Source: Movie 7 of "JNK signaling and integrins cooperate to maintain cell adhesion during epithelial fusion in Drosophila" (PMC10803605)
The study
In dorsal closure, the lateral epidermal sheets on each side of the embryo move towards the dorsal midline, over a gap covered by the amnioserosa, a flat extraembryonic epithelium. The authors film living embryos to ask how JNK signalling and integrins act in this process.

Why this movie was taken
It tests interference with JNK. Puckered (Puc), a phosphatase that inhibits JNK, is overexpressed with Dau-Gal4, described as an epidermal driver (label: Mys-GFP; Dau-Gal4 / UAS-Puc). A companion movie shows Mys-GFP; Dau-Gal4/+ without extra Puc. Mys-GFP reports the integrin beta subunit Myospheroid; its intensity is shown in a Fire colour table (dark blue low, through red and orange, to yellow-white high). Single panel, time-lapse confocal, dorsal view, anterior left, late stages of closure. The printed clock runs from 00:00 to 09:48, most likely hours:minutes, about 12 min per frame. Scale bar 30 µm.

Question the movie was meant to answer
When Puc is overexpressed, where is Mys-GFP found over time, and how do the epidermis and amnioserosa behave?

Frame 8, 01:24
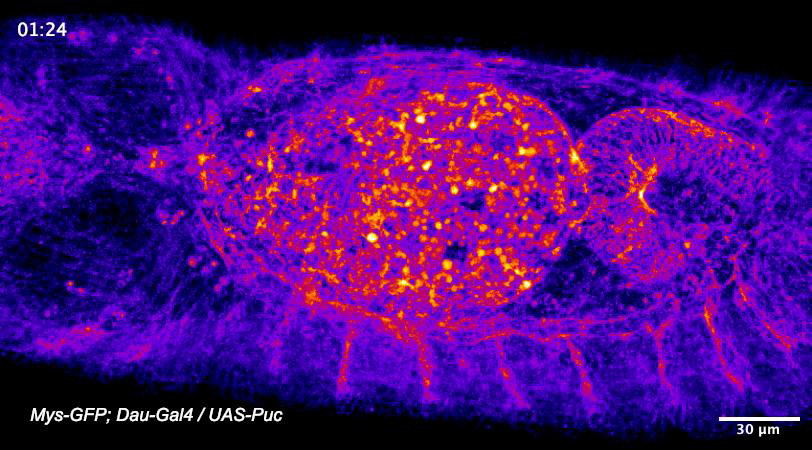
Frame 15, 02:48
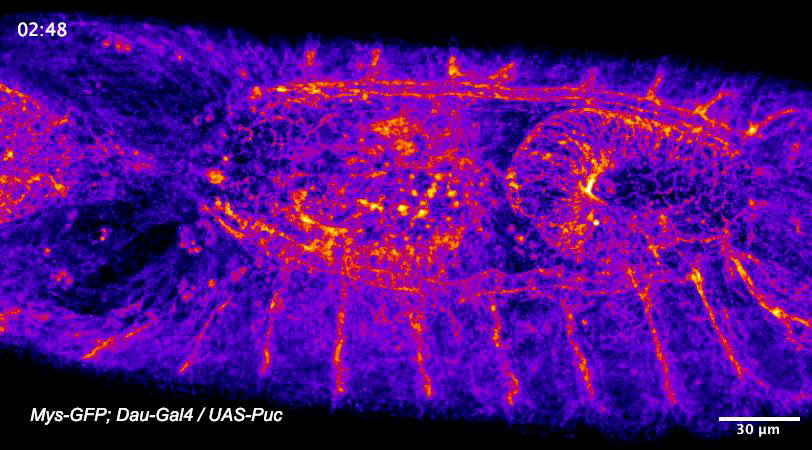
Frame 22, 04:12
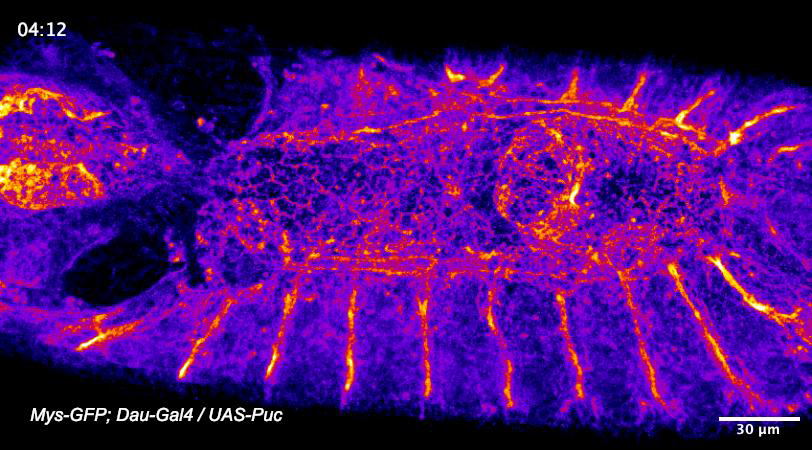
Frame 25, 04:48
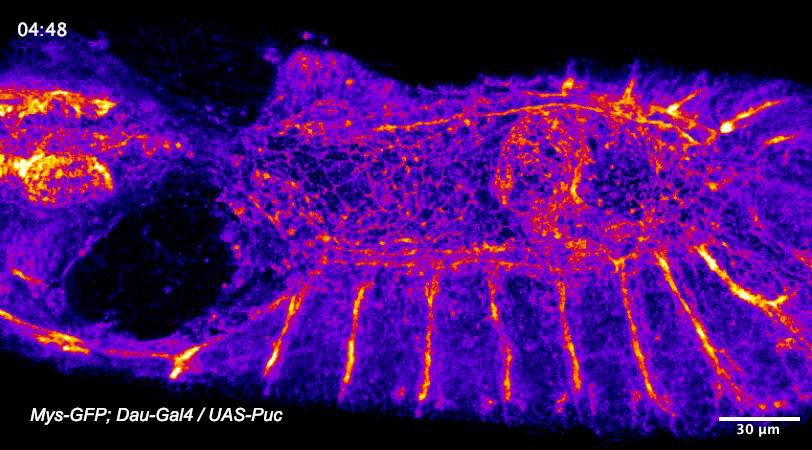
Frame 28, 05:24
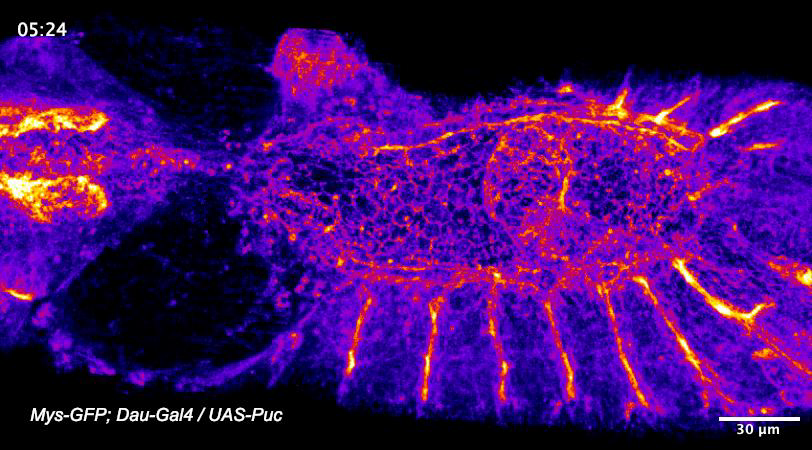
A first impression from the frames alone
Mys fails to mark the closing boundary while it builds up strongly at muscle attachments in the same embryo. In the frames, no continuous Mys line edges the flanks and no seam forms at either canthus. Attachment stripes and head muscle nevertheless brighten for hours. According to the earlier notes, the control shows both the line and the seams by these stages. The loss is therefore spatially selective, which argues against a general shortage of integrin. Inference: JNK may be needed to recruit or stabilise integrin at the epidermis-amnioserosa interface in particular. Alternatively, the interface separated first and the line was lost as a consequence. A dim line lost beneath yolk signal or outside the focal depth also remains possible.

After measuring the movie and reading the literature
Integrin lost at closing edge, kept at muscles
In the one filmed fly embryo with JNK signalling blocked, the bright integrin edge seen around the closing hole in the one control embryo is not seen while muscle attachments keep theirs, as the source paper already states; but other integrin lines do run along both flanks, and the hole may already be open in the first frame.

Everything here rests on one Puc embryo and one control embryo. Two needed tests could not be made: there is no amnioserosa or heart marker, and my automated score for end seams failed to separate the movies.

In the control, epidermis and amnioserosa meet at a bright lens-shaped integrin line, tapering into seams from about frame 12. By eye that pattern is missing under Puc overexpression. Attachment brightness meanwhile climbs from 103 to 147 between frames 13 and 26. So far the first reader is right.

The claim that no continuous line edges the flanks is not. Long Mys lines are visible on both flanks. In three measured frames, 10 of 10 hand-placed paths had 84-100% coverage and contrast of 28-68, above their own shifted controls. The margin is thin for three of them, and 5 of 20 shifted controls reached 24-28.5, so only the upper inner line and one lower line are strong.

Their identity is untested. Contrast does not settle it: the control's separate outer line scores 26-40, its leading edge 75-90 but 27 in a dim stretch, and the upper Puc line rises to 68. On one of two flanks the inner line remains continuous after neighbouring epidermis has pulled away. Heart precursors concentrate betaPS integrin on their leading face (PMC3305622). I therefore favour cardioblast rows or related mesoderm at about 60%, with residual leading edge at about 30%.

The inference that JNK recruits integrin to this interface cannot be tested here. Frame 1 already shows a free yolk-ball edge with gut beside it and a dark gap, resembling the paper's fixed Puc embryo with detached amnioserosa. If contact is gone, the line's absence follows. A polygon network in the central field could, however, be surviving amnioserosa. Before about frame 10 the control line is hidden too. Attachments argue against general integrin shortage, and similar attachment brightness argues against stage mismatch.

The source paper states the finding directly. The movie legend says Mys is lost from the leading edge as it detaches and sustained at attachments; the Results claim loss before detachment in hep embryos and the same phenotype with Puc. Figures 2A, 2B and 3D-F illustrate it. What remains new is a caution for this movie: the flank lines, unlabelled in Figure 2B, need identifying, and the order of integrin loss and separation is unreadable. Earlier filming with heart and amnioserosa markers would help. Added interest is low.

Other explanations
Probabilities are judgements and overlap, because 1 can precede the best explanation.
1. JNK is needed first to recruit or stabilise Mys at the interface, detachment following (the authors' model). For: Results on hep, 'prior to cell detachment'; reduced LE Mys in fixed Puc embryos. Against, in this movie: no interface is clearly seen before the loss, so order cannot be read. About 50% as biology; untested here.
2. General integrin shortage. Against: attachments build up (103 -> 147). About 3%.
3. One of the two flank lines is residual LE, so Mys is reduced or displaced, not absent. For: paired lines; dim control LE stretch 27, like the Puc lines; upper line 68 at frame 26. Against: that line outlasts local epidermal retraction on 1 flank, and no converging seams are seen by eye. About 30%.
4. LE hidden by yolk, focus or projection. Applies up to about frame 10, where the control LE is hidden too; weaker after about frame 14, when fine lines are visible. No z-stack to test it. About 10% as the main cause.
5. Stage mismatch. Against: attachment brightness at Puc frames 13-20 (103-123) is close to control frames 20-24 (101-128), when the control LE is bright; display scaling between movies is unknown. About 7%.

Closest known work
Nearest: PMC10803605 (source, opened): same movie, same claim of LE loss with attachments sustained. Left as new: only a caution that flank Mys lines exist in this movie and could be mistaken for, or partly be, the LE, and that order of loss and detachment is unreadable. PMC3305622 (opened, passages): betaPS on the leading face of migrating cardioblasts, a ready explanation for a second line; no JNK or Puc manipulation in passages read. PMC4718732 (opened, passages): crumbs FERM-motif embryos lose amnioserosa integrity although AS betaPS and the JNK reporter are largely normal; AS loss need not start with integrin mislocalisation. PMC3920512 (not opened, abstract only): Rab11 and betaPS adhesion.

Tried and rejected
Free path tracing wandered off visible lines; replaced by hand-placed paths with shifted controls, which carry selection bias, and 5 of 20 Puc shifted controls reached 24-28.5. The seam score did not separate the movies and is not used. Attachment values at frames 4-8 are not used because the control box overlaps yolk. Contrast was tried as an identity test for the lines and rejected, because LE and outer-line ranges overlap. Absolute between-movie brightness is not trusted (compressed Fire display). A check was an empty test.

